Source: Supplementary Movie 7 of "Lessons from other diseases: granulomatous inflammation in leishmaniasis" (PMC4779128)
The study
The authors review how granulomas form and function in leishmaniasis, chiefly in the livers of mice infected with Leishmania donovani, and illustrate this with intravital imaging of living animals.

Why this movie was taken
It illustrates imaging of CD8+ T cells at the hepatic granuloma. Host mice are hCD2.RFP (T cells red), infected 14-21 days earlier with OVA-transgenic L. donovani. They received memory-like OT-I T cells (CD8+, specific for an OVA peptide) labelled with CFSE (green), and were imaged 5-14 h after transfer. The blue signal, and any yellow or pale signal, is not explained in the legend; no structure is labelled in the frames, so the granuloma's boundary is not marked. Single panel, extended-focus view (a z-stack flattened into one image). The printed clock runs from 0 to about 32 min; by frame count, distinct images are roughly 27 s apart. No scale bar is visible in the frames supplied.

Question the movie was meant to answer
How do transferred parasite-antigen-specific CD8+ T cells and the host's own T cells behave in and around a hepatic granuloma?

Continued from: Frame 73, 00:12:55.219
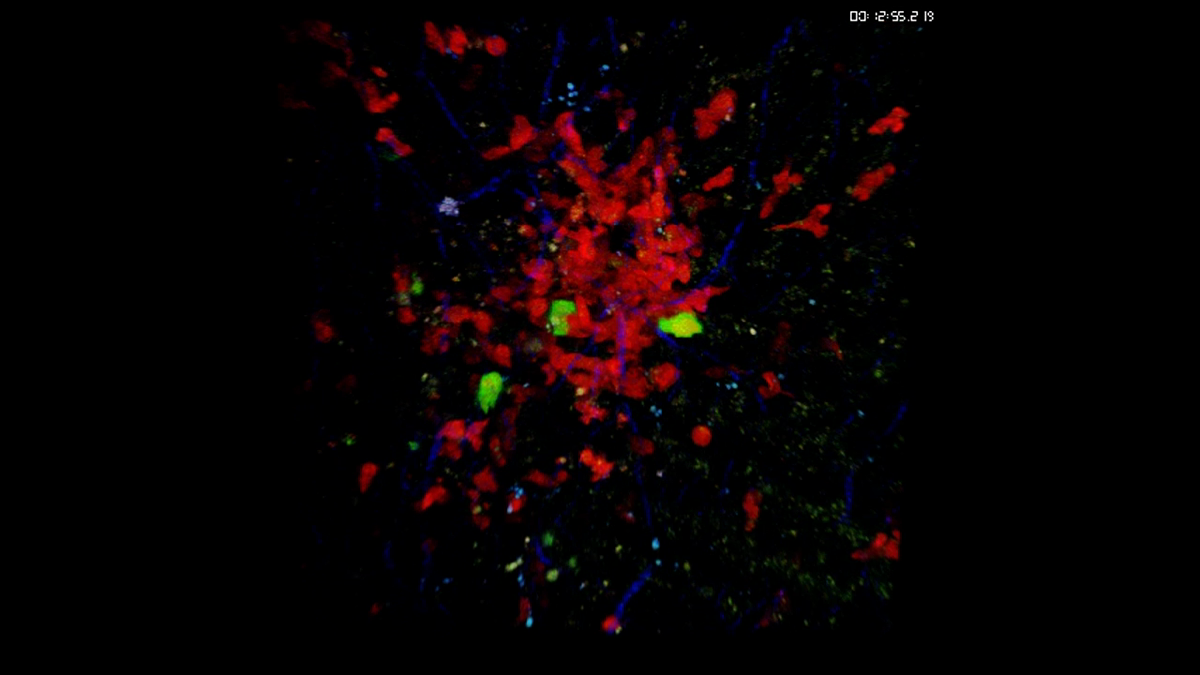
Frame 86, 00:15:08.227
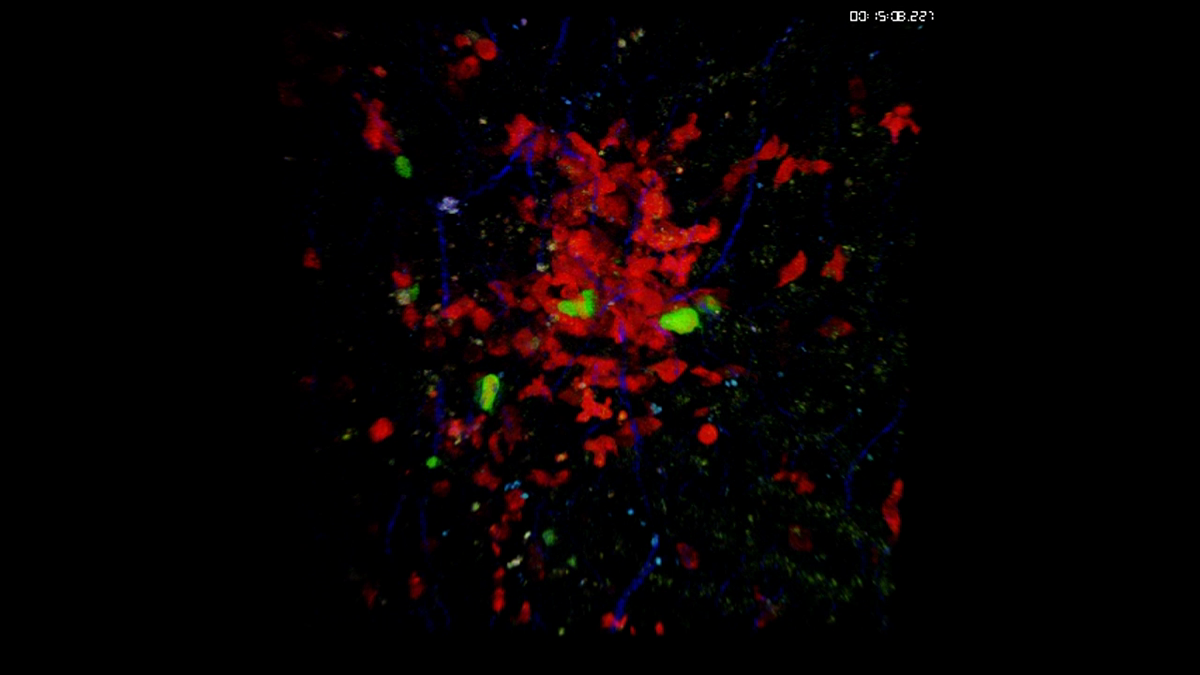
The OT-I cell inside the granuloma stops holding its site and begins to crawl. Its notched body becomes compact, points a process deeper into the cluster, lengthens that way and ends L-shaped about half a cell length from its start. A stable fibre landmark rules out tissue drift. This order suggests actin-led squeezing between packed neighbours, so its retention is loose and local rather than full arrest. The brightest OT-I cell only rounds into a lens at the fibre junction, again losing most RFP overlap, and the one below keeps its place.

A dim CFSE-positive body appears beside the brightest cell only in the last image: perhaps another OT-I cell, or depth sampling. On the outer flank, an OT-I cell that had repeatedly dimmed beside host cells re-emerges at the same site, first as a thin process and then as an oval, so it has probably moved in depth rather than arrived.

Host traffic remains two-way: one cell approaches the upper rim while another stretches outward across a fibre. The forked departing cell meets a second host cell coming from farther out, and the two are apart again in the next distinct image, another brief contact.

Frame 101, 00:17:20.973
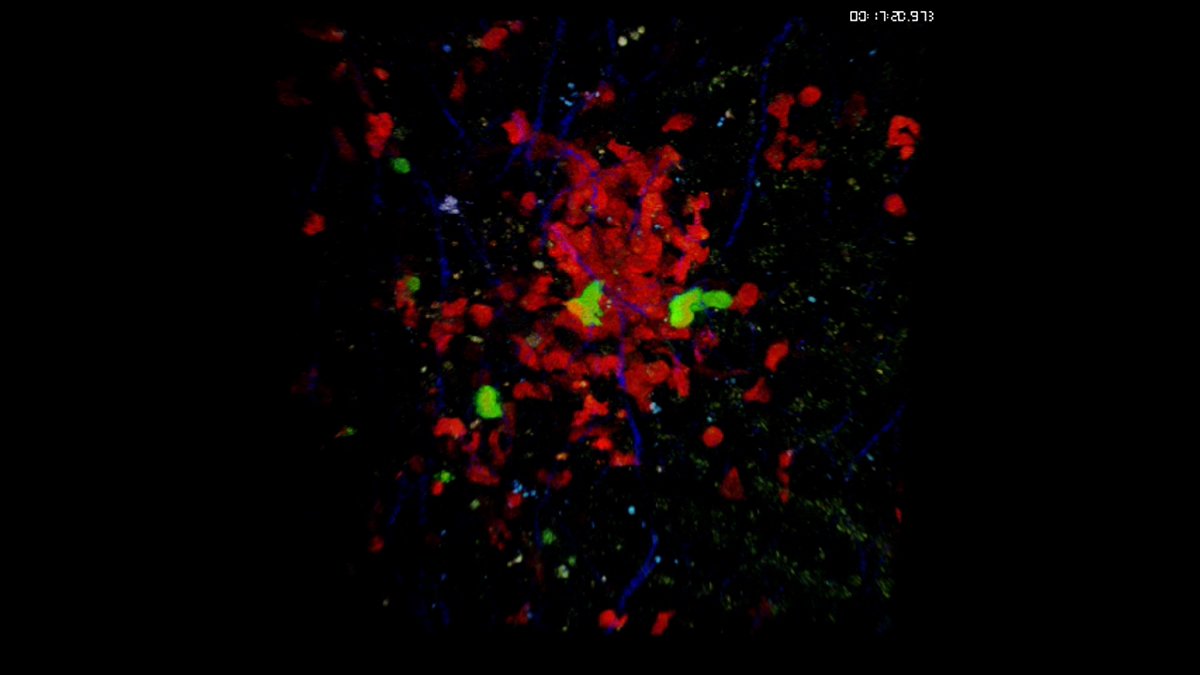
The body that appeared dimly beside the brightest OT-I cell is now clearly a second OT-I cell, and it becomes a meeting point at the granuloma's edge. It brightens to full size, probably by coming into the imaged depth, and edges outward. It then lengthens back toward the brightest cell, which narrows and reaches toward it until their CFSE signals touch. Shared attraction or antigen could hold both there, but stacking remains possible.

A host T cell from the surrounding liver crawls inward about two cell lengths, stretches against the newcomer and then rounds up beside it. A second takes a longer, steady path toward the granuloma's lower flank, so inward recruitment is clearer than before. On the upper flank, a host arm curls into a hook, perhaps around an unlabelled cell, then opens.

The OT-I cell inside the cluster broadens, shifts about half a cell length, then stalls with RFP overlap at its trailing side: a short step rather than sustained crawling. The one below rounds up in place.

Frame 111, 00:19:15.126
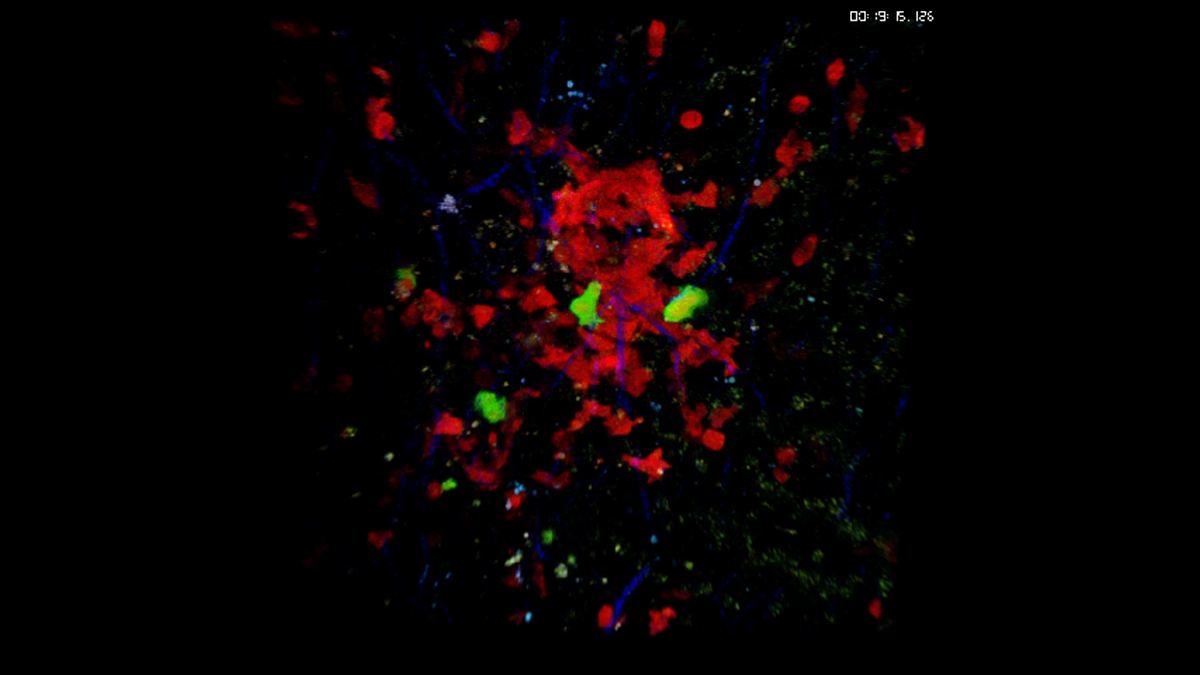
A host T cell leaves the OT-I meeting point at the granuloma's edge, so this contact too was brief. The host cell that had rounded up beside the second OT-I cell draws out a process and crawls steadily away, covering about two and a half cell lengths in under two minutes, which is sustained migration. The second OT-I cell moves the other way: its profile slides back over the brightest one until a single lens remains with a dim outer fringe. It could have crawled above or below its neighbour, or sunk out of the imaged depth, so lasting contact is unproven.

The OT-I cell inside the cluster loses its RFP overlap and narrows at the waist while staying put; the one below turns lobed in place. A host cell on the near flank detaches from the cluster but stops close by. In the upper cluster, RFP signal becomes a ring around dark gaps, perhaps host T cells encircling unlabelled macrophages, though fibres fading there suggest a depth shift.

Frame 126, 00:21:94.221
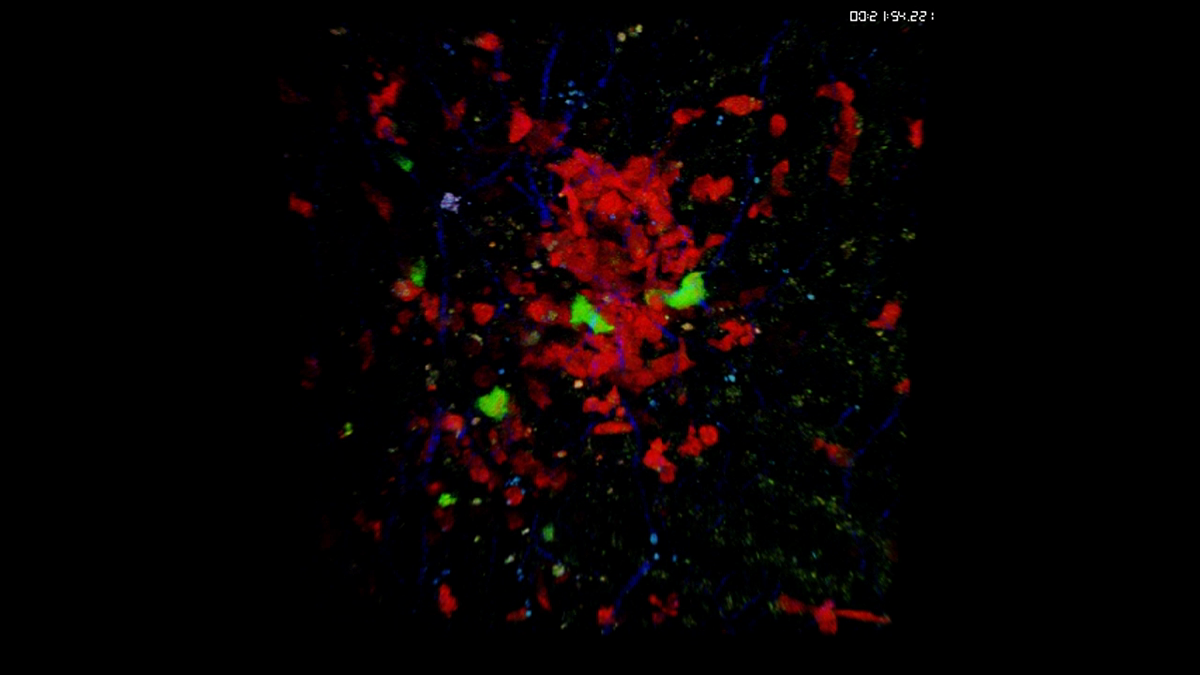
The OT-I cell inside the granuloma turns to search deeper among its neighbours without leaving. It compacts, lengthens and swings its axis toward the cluster's interior, ending as a two-lobed wedge a fraction of a cell length on, as expected if actin protrusion is restrained by crowding or adhesion. The brightest OT-I cell loses most RFP overlap, becomes lobed, then curves at the same fibre junction, with a dim process or overlapping cell reaching inward. The one below holds its place.

Host T cells keep regrouping. Beyond the upper flank, several link into an arch and separate again within about 27 s, another brief contact. On the near flank, one cell loses its bridge to the cluster and pairs with another outside, while the earlier-detached cell is joined to the edge again, so leaving can be reversible.

The ring in the upper cluster fills and breaks into separate cell outlines, weakening the idea of stable encirclement of macrophages, though depth could contribute. On the outer flank, a dim CFSE-positive body resurfaces in the last image at the site an OT-I cell has occupied before, so this is probably the same cell returning into view rather than an arrival.

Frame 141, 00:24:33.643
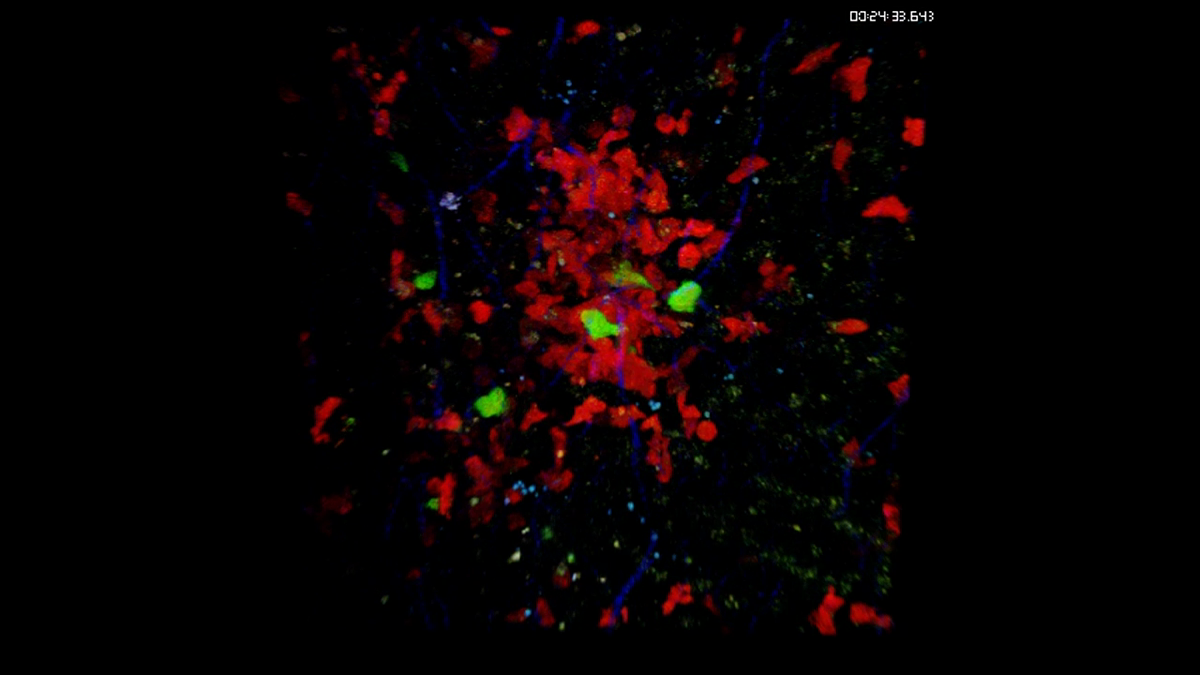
A second OT-I cell probably enters the granuloma. The dim extension beside the brightest OT-I cell is best read as this neighbour overlapping it. A small CFSE-positive body first appears above the extension, then broadens, separates and lengthens deeper among host cells, about one cell length inward. Its unbroken path from the extension favours crawling, but the dim OT-I cell that faded within a cell width of this place in the first two minutes could instead be rising back into the imaged depth. The brightest cell compacts at its fibre junction, and the other two prominent OT-I cells remain local while reshaping, so neighbouring OT-I cells differ in mobility.

On the upper flank, a host T cell reaches the fibre, stretches along it into a rod and joins the cluster's edge. This suggests the fibre, or a sinusoid beside it, guides entry. A second host cell elongates outward and crosses the fibre, so traffic stays two-way. Below the granuloma, another crawls steadily about three cell lengths and meets a small CFSE-positive body; whether they signal to each other is unknown.

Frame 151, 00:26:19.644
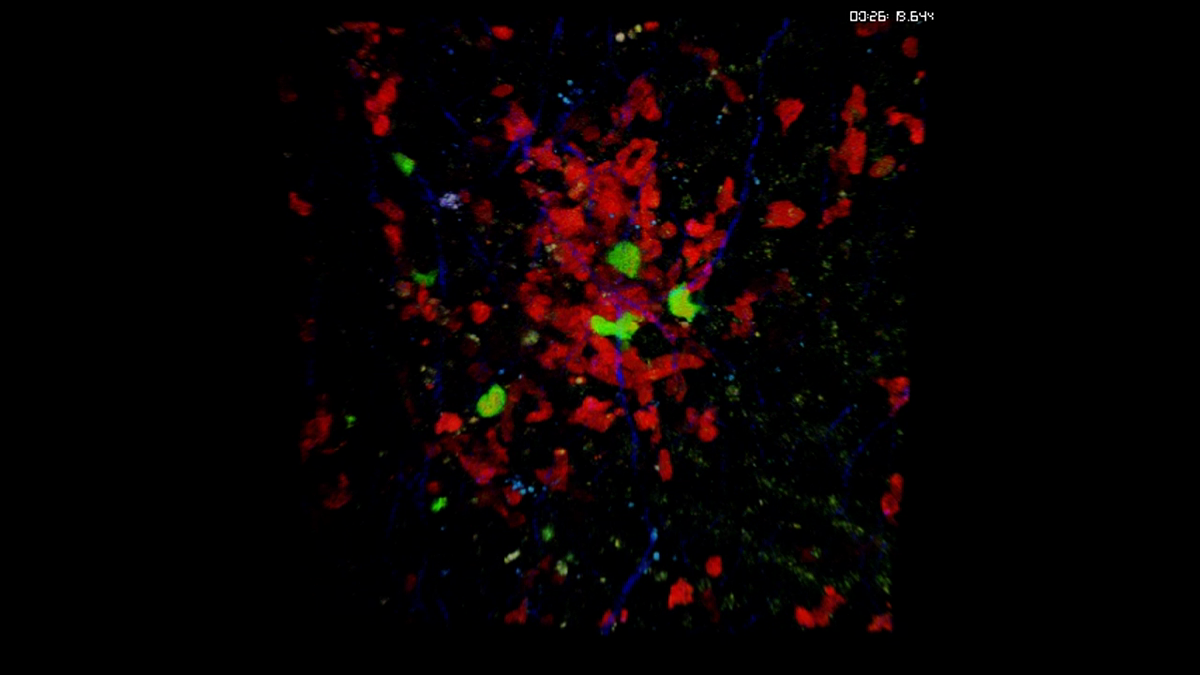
The second OT-I cell consolidates its entry into the granuloma, which strengthens the case for crawling over depth sampling. Its body widens into a rounded front deeper in the cluster while a tapered tail points back toward the fibres; the tail then retracts, leaving a compact cell somewhat deeper. This order fits actin-led advance followed by myosin-driven rear retraction. It also loses its RFP overlap, so it may have shifted in depth too. The OT-I cell already inside stretches into a dumbbell, then gathers its bulk across the fibre, probably squeezing through a narrow gap. The brightest cell only becomes lobed at its junction.

Among host T cells, one from the surrounding liver crawls steadily inward about two cell lengths, while the one that crossed the fibre continues away, confirming its departure. The small CFSE-positive body below no longer has a host cell against it, so that contact was brief. A dark gap opens beside the lower fibres, perhaps because host cells moved or an unlabelled cell lies there.

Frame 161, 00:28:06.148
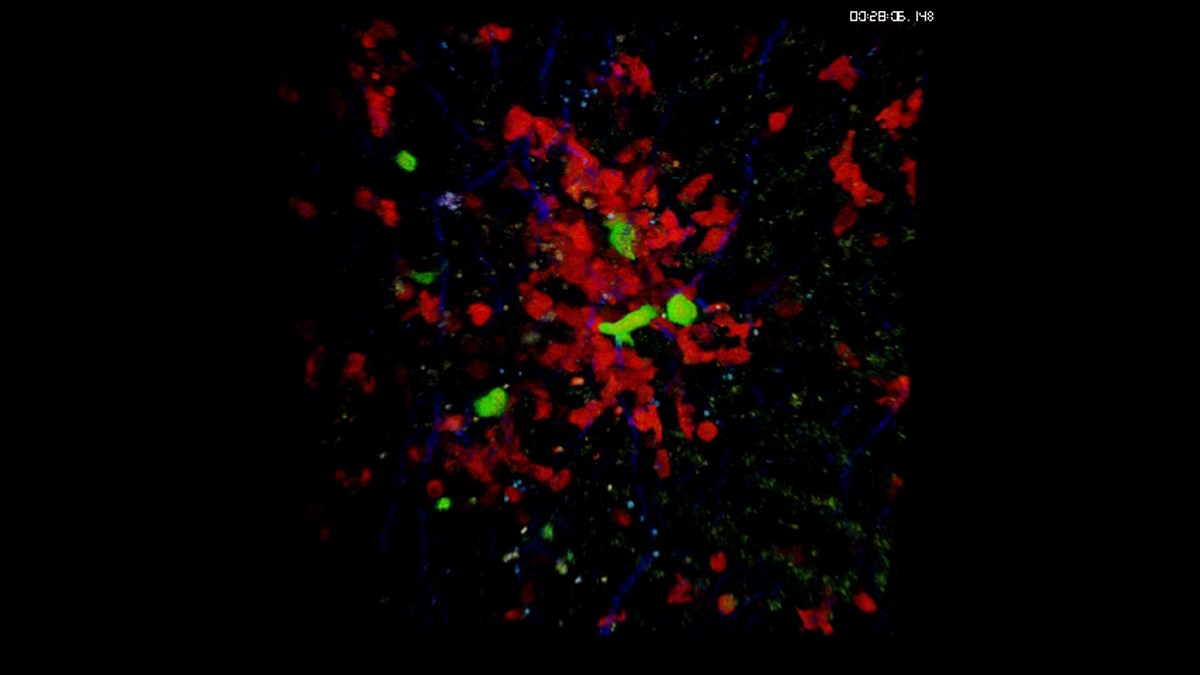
The OT-I cell long resident inside the granuloma polarises toward the brightest OT-I cell. Its dumbbell gathers, then becomes a slim rod pointing outward while its rear stays near the fibre and a small side foot projects there, as expected if actin-led extension outpaces adhesive release. Its tip nearly meets the brightest cell, but a narrow gap remains, so this is an approach rather than proven contact. The brightest cell rounds up at its junction. The second OT-I cell lengthens and advances roughly half a cell length deeper, reinforcing crawling entry, while the one below stays put.

Host T cells also arrive: one continues inward from the surrounding liver, flattens across the fibre and joins the group inside it, about two cell lengths in all. Beside the brightest cell, another moves in as lower-flank host cells stretch outward; together they form an open ring, perhaps around an unlabelled macrophage or simply by crowding. A third cell moves farther away. Fibres therefore do not block inward traffic, although flattened depth cannot show whether cells pass above or below them.

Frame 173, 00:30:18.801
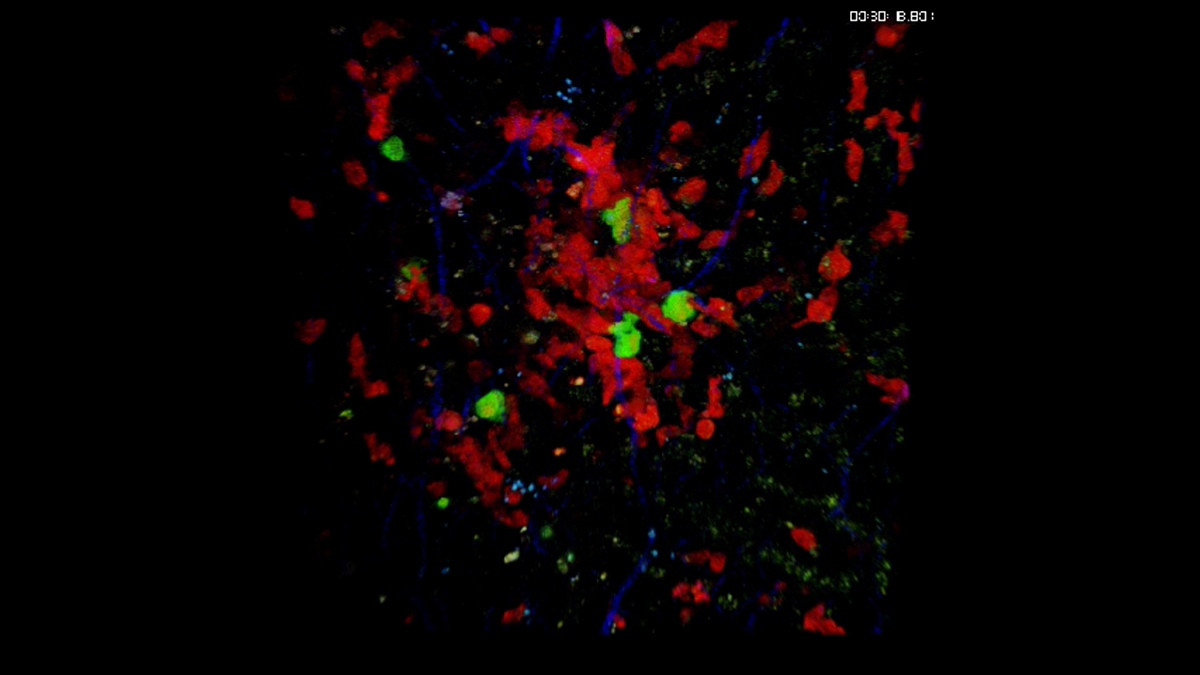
The OT-I cell long resident inside the granuloma withdraws its reach toward the brightest OT-I cell and repolarises. Its slim rod first becomes Y-shaped as the side foot lengthens; the rod then retracts and the cell's bulk gathers along the fibre, leaving a small rear knob. The foot therefore acts as a rival protrusion. Competing actin fronts, with the losing one retracted by myosin, would explain this search without departure. The brightest cell stays compact at its junction. The second OT-I cell reshapes and keeps edging deeper, about half a cell width, so its inward advance slows but has not stopped.

The host-cell ring beside the brightest cell breaks up within a minute, arguing against stable encirclement of a macrophage. One host T cell there crawls outward about two cell lengths and closes on another host cell. On the upper flank, an approaching host cell turns to lie along the fibre, again suggesting guidance by the fibre or a nearby sinusoid, while a bridge between cluster and fibre forms and breaks within about 27 s.

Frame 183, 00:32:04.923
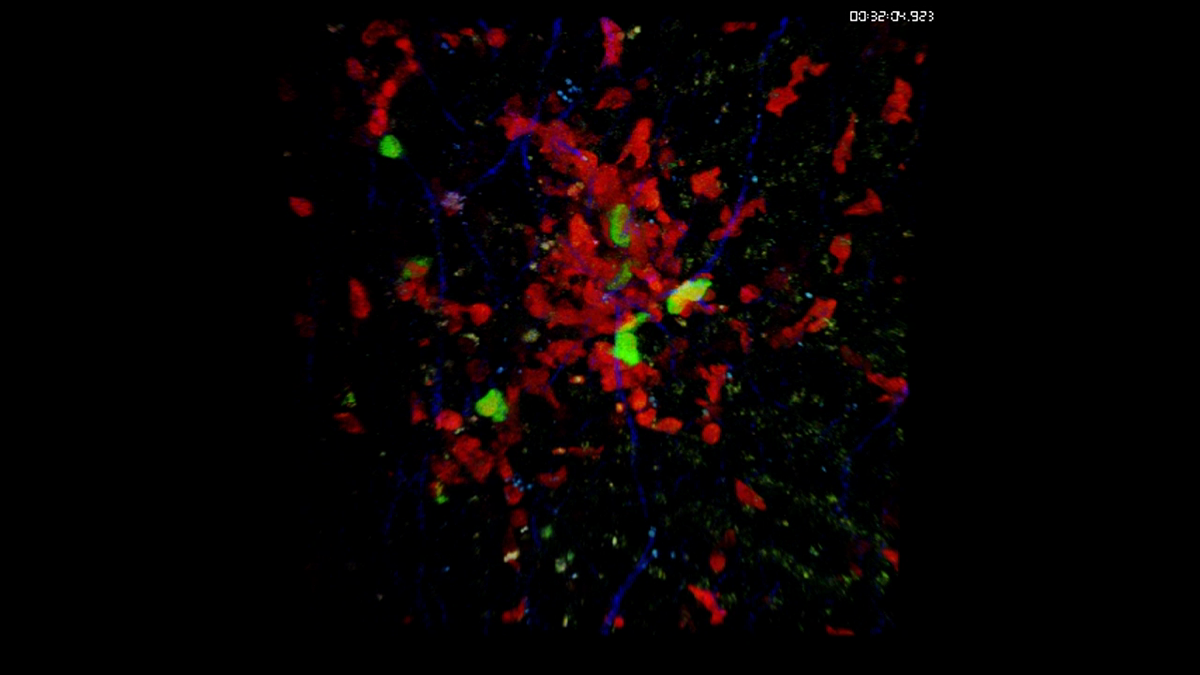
The brightest OT-I cell polarises again at the granuloma's edge, this time while overlapping a host T cell. A host-cell process first points into its rounded outer side; RFP overlap then spreads as the OT-I cell lengthens along the fibre branch, shifting less than half a cell length. The host cell may be crawling over or against it, but flattened depth leaves contact unproven. The long-resident OT-I cell again extends a narrow arm toward it while its bulk stays put, so reaching and withdrawing alternate.

The second OT-I cell narrows and dims in place. A faint CFSE-positive body surfaces between it and the resident cell, close to where a dim OT-I cell faded in the first two minutes, so it may be that cell coming back into the imaged depth. On the upper flank, a host T cell stretched along the fibre links to the cluster, then separates.

Over 32 minutes, host T cells exchanged continually with the granuloma, while most OT-I cells searched slowly around their sites. Only the resident and second cells shifted by several cell widths. In earlier work OT-I cells moved more slowly, over shorter tracks, when parasites carried OVA (PMC2837408), and this behaviour fits that, but without a non-specific control this movie cannot separate antigen from adhesion or crowding.

